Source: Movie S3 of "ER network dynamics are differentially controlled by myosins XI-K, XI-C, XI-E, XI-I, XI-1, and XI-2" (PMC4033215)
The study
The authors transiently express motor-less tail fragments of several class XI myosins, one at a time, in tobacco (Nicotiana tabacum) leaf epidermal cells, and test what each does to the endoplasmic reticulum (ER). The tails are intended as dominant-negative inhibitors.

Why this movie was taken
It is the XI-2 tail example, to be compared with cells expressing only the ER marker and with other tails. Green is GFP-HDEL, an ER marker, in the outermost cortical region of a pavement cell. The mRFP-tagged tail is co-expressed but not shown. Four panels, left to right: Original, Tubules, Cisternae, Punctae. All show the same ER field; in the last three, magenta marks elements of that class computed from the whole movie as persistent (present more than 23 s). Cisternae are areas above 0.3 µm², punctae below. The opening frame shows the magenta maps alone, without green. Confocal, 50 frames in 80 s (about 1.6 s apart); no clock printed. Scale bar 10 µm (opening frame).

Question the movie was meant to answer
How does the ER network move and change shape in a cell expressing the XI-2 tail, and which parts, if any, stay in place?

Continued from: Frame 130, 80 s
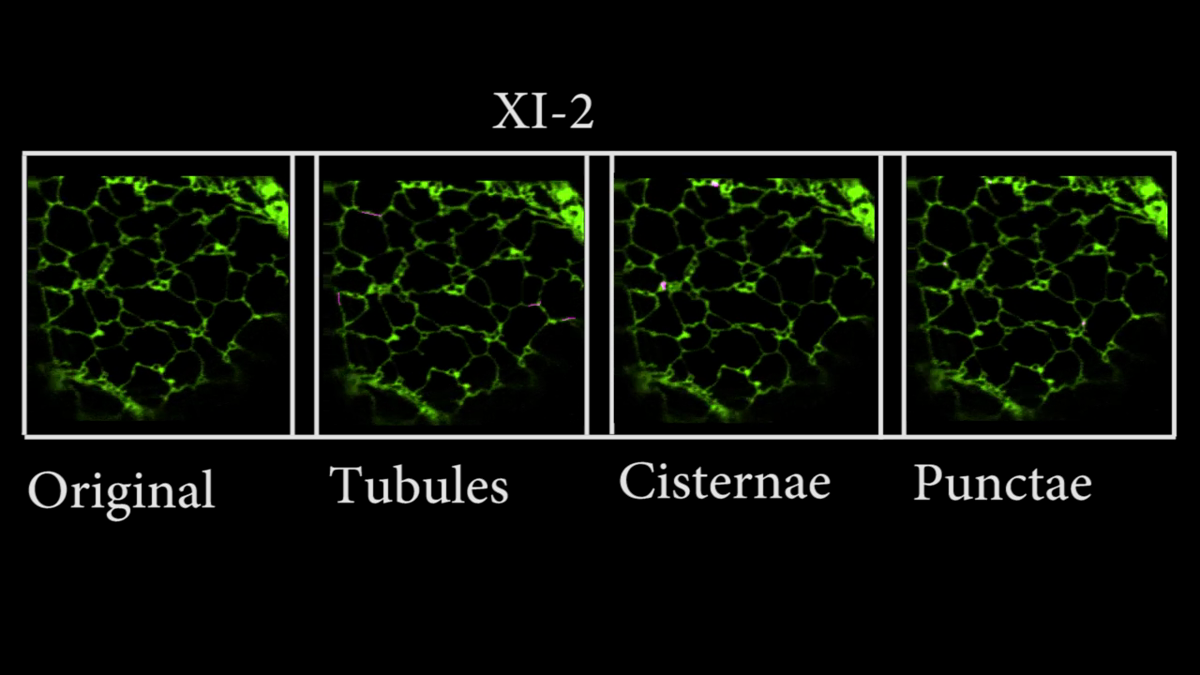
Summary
The cortical ER of this pavement cell is one continuous membrane network, mostly tubules joined at three-way junctions. It shares the thin cytoplasm with a dense strand that probably follows actin. In plant cells generally, myosin XI drives much ER movement, while some sites seem anchored to the plasma membrane. The opening image is held to 20 s; after that one labelled second is about 1.3 s of cell time. Here the network first changed locally. At 25-27 s a tubule grew into the central mesh and joined the tubule already dividing it; the small polygon between them closed by 35 s, while most nearby polygons held. From about 42 s whole polygons were rebuilt: junctions came apart, and tubules aligned into arcs and a nearly straight chain by 49-50 s. They slackened into smaller polygons by 57 s. A second round stretched cables at 61-68 s and relaxed by 79 s. The strand lost over half its dense membrane by 38 s, recovered little, carried dense masses toward its lower end at 46-55 s, opened by 62 s and partly refilled by 68 s. Residual myosin pull, streaming drag and focus changes could all contribute. The open network never collapsed into sheets.

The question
In this cell expressing the XI-2 tail, the ER remains mobile: comparing 25, 47, 68 and 79 s shows polygons merging, tubules realigning and meshes reforming. The maps (0 s) mark only four short tubule segments, two cisternae and three punctae as persistent. The two tubules below the strand stay in place throughout, and both cisterna sites keep ER, with less from 70 s and 77 s. The central ringed junction also stays, though unmarked. The maps come from this same movie, so they do not independently prove anchoring. The paper's marker-only clip looks similar: five tubules, one cisterna and six punctae are marked, and after about 24 s the ER pattern correlates with itself at 0.42, against 0.47 here. In the XI-K tail clip it is 0.95, with large persistent cisternae, so this comparison can detect a frozen network. The XI-2 tail therefore has little visible effect on ER remodelling in this cell, matching the reported outcome for this tail (PMC5216105). With one cell each, a modest slowing can't be excluded.

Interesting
First, tubules repeatedly align into cables, then relax into polygons (47-57 s, 61-79 s). Pull along actin followed by release and fusion could cause this. I am moderately sure of the cycle, less of its cause; imaging ER with labelled actin, with and without latrunculin B, would test it.

Second, one tubule extends about 3.5 µm in 1.6 s, probably fuses with its neighbour, and is zipped up within about 13 s of cell time (25-35 s). Growth and ring closure are steps that the XI-1 and XI-K tails are reported to inhibit (PMC5216105), so both still work beside the XI-2 tail, which is reported instead to slow Golgi bodies, mitochondria and peroxisomes strongly (PMC5216105). I am sure of the sequence, unsure of the motor; imaging ER and Golgi together in cells with the XI-2 tail would show whether organelles slow while the ER does not.

Third, small closed rings sit at many junctions and along the chain. The pair at the central junction keeps its place for the whole recording, so these are not simply polygons about to close. ER wrapped around Golgi bodies or other organelles, or held at a plasma-membrane contact, would fit. The rings are clear, their meaning a guess; imaging with a Golgi marker and with VAP27 or NET3C would separate these.

